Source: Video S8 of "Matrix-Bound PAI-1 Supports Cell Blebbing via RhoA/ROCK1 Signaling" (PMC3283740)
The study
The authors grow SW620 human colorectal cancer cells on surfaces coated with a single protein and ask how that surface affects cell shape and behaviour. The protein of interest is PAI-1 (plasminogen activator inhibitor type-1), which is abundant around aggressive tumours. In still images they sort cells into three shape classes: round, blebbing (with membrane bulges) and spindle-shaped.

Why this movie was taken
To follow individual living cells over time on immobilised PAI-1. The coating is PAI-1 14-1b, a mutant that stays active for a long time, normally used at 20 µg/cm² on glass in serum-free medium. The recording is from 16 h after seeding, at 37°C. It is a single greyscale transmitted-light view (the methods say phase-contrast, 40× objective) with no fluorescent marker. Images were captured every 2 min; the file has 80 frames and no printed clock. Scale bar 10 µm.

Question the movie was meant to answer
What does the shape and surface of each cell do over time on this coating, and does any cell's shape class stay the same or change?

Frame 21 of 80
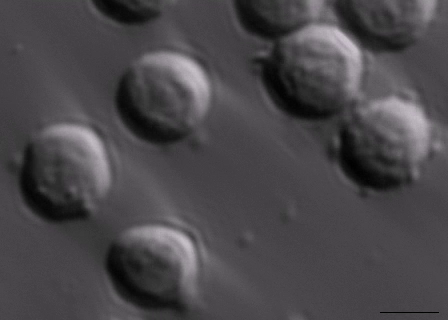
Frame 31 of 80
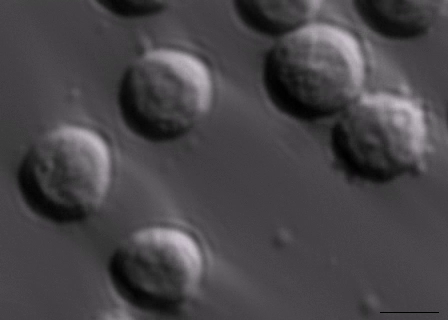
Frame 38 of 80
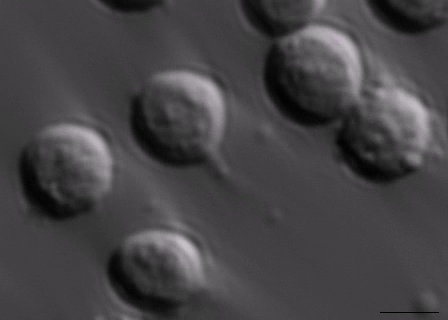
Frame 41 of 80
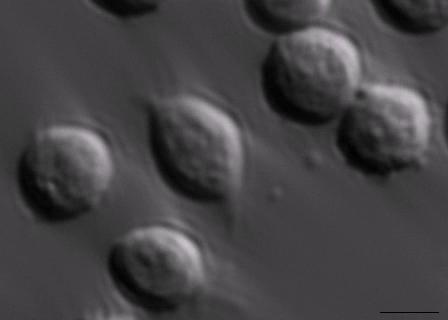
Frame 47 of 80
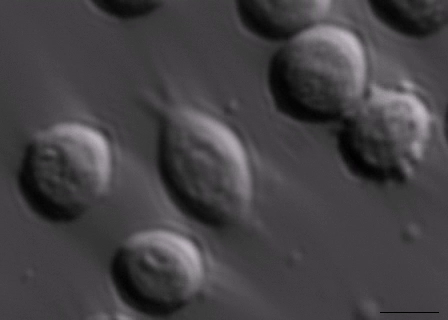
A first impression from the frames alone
A round cell becomes a bipolar spindle within about 10 min, without a sustained blebbing stage. Seen: the cell is round at frame 34, has a thin leading process at 37-39, and is lemon-shaped with a rear point by 41. It stays spindle-shaped to frame 80. Apart from brief knobs and spikes it never has the all-round blebs of the blebbing cell, and that cell never elongates. Known: round or blebbing and elongated modes are often treated as interconvertible states set by Rho/ROCK tension and by Rac-driven protrusion and adhesion. Inference: round cells on this coating may be a poised state that can go straight to spindle, with blebbing as a separate branch rather than an obligatory intermediate. The abruptness after more than an hour of roundness suggests a threshold, such as one protrusion gaining a hold. This is one cell.

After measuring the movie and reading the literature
A smooth round cancer cell abruptly turns spindle-shaped
One smooth, round colon cancer cell (1 of 4 smooth cells followed) on a PAI-1 coating put out a thin foot, slid about 11 micrometres and began turning into a spindle within about 15 minutes, with no all-over blebbing seen in the hour before, although the paper uses this movie to show a "blebbing" cell that spreads.

The tests that would establish a cause or route (adhesion and Rho/Rac sensors, faster imaging, tracking from seeding, many cells) cannot be run on these files, and no other movie repeats the full switch (0 of 3). What follows is one cell.

One of four smooth SW620 cells followed becomes a lasting spindle; the single blebbing cell does not. For over an hour the cell sits nearly still and round, with isolated knobs and spikes. At frames 35-39 one thin process extends, the body slides towards it, a rear point appears at 40, and it is lemon-shaped by 41. Relative elongation is flat at 1.47 through frame 34, passes 2 at frame 41 and 3 at 51, and ends near 3.8. The onset is abrupt; elongation takes about another hour. The first reader missed the 11 um relocation in 16 min and the larger footprint. There is no splice or drift at the event.

Full-surface blebbing is absent beforehand. Edge roughness is well below the blebbing neighbour in three arcs (AUC 0.98-1.0), and no target frame of 34 reaches the blebber's lower quartile. Against this, a few frames overlap the blebber's minimum, and single protrusions appear at frames 15-21 and 31. Brief or basal blebs could escape this imaging.

The paper already reports the event: a blebbing cell can spread and return, "or stay spread (Video S8)". The discrepancy is the starting class: the spreading cell is not visibly blebbing. The paper separates round from blebbing, counts few round cells on PAI-1, and models two states. No opened figure shows S8. Its "blebbing" S6 cell mostly scores as smooth as this one, though it bulges briefly, so the label may be loose (inference).

Delayed, adhesion-led spreading fits best: short protrusions fail until one holds. Loss of coated PAI-1 is a plausible, untested cause; population RhoA on PAI-1 does not fall, which does not help a general Rho-drop account. "Poised state" and "separate branch" are untested. Nearly all cells bleb at seeding and the blebber itself quietens, so blebbing, quiet round, then spindle fits equally well.

Drug-driven loss of blebbing with elongation in SW620 and interconversion of rounded and elongated tumour cells are known. What remains is a modest correction to one published example.

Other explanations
1) A formerly blebbing cell in a quiet pause (about 50%; compatible with the seen event): the paper plots 100% blebbing at time 0 and roughly 78% at 19 h on PAI-1, and the blebber here itself quietens, 7.15 to 4.62. Against: no blebbing in 66 recorded min. Untested; it would undo the "separate branch".
2) Blebs hidden by focus or sampling (about 20%): a neighbour's blebs are resolved in the same frames, which argues against full-surface blebbing; basal or seconds-long blebs are not excluded.
3) Cue from a neighbour (about 10%): it ends beside the lower cell, but the process forms across a clear gap.
4) Recent division or sick cell (about 5%): constant size and roundness for 66 min, no division seen.
5) Drift, splice or focus artefact (under 3%): neighbours stay put, frame differences ordinary.

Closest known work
Nearest: PMC3283740 (source, opened): same event, described as blebbing-to-spread. What is left as new is only the starting class of one cell (smooth, not visibly blebbing for 66 min) and the order process, relocation, rear point. PMC3492328 (passages opened): SW620 by DIC; round blebbing cells stop blebbing, flatten and elongate under PDGF plus Y27632; drug-induced, no PAI-1, starts from blebbing. PMC2949394 (passages opened): rounded and elongated melanoma modes interconvert under opposing Rho/ROCK and Rac; no single-cell non-blebbing start in the passages read. PMC4328143 (passages opened): threshold-like reversible switch to stable-bleb motility in zebrafish progenitors; different direction and shape.

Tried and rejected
Two texture/gradient thresholds failed to outline cells. Relief integration works for isolated cells but is direction-biased and unreliable for the lower cell. The first bleb score failed its positive control and was dropped; the angular high-pass version passed and was repeated on other arcs. It was rejected for S7, where circle fits failed (raw values there 3.7 and 7.8 were high). My earlier statement that the cell is at its smoothest just before the switch holds for the lower arc only and is withdrawn for the whole edge. Rejected readings: splice or drift; complete conversion in 10 min; "separate branch" as shown.

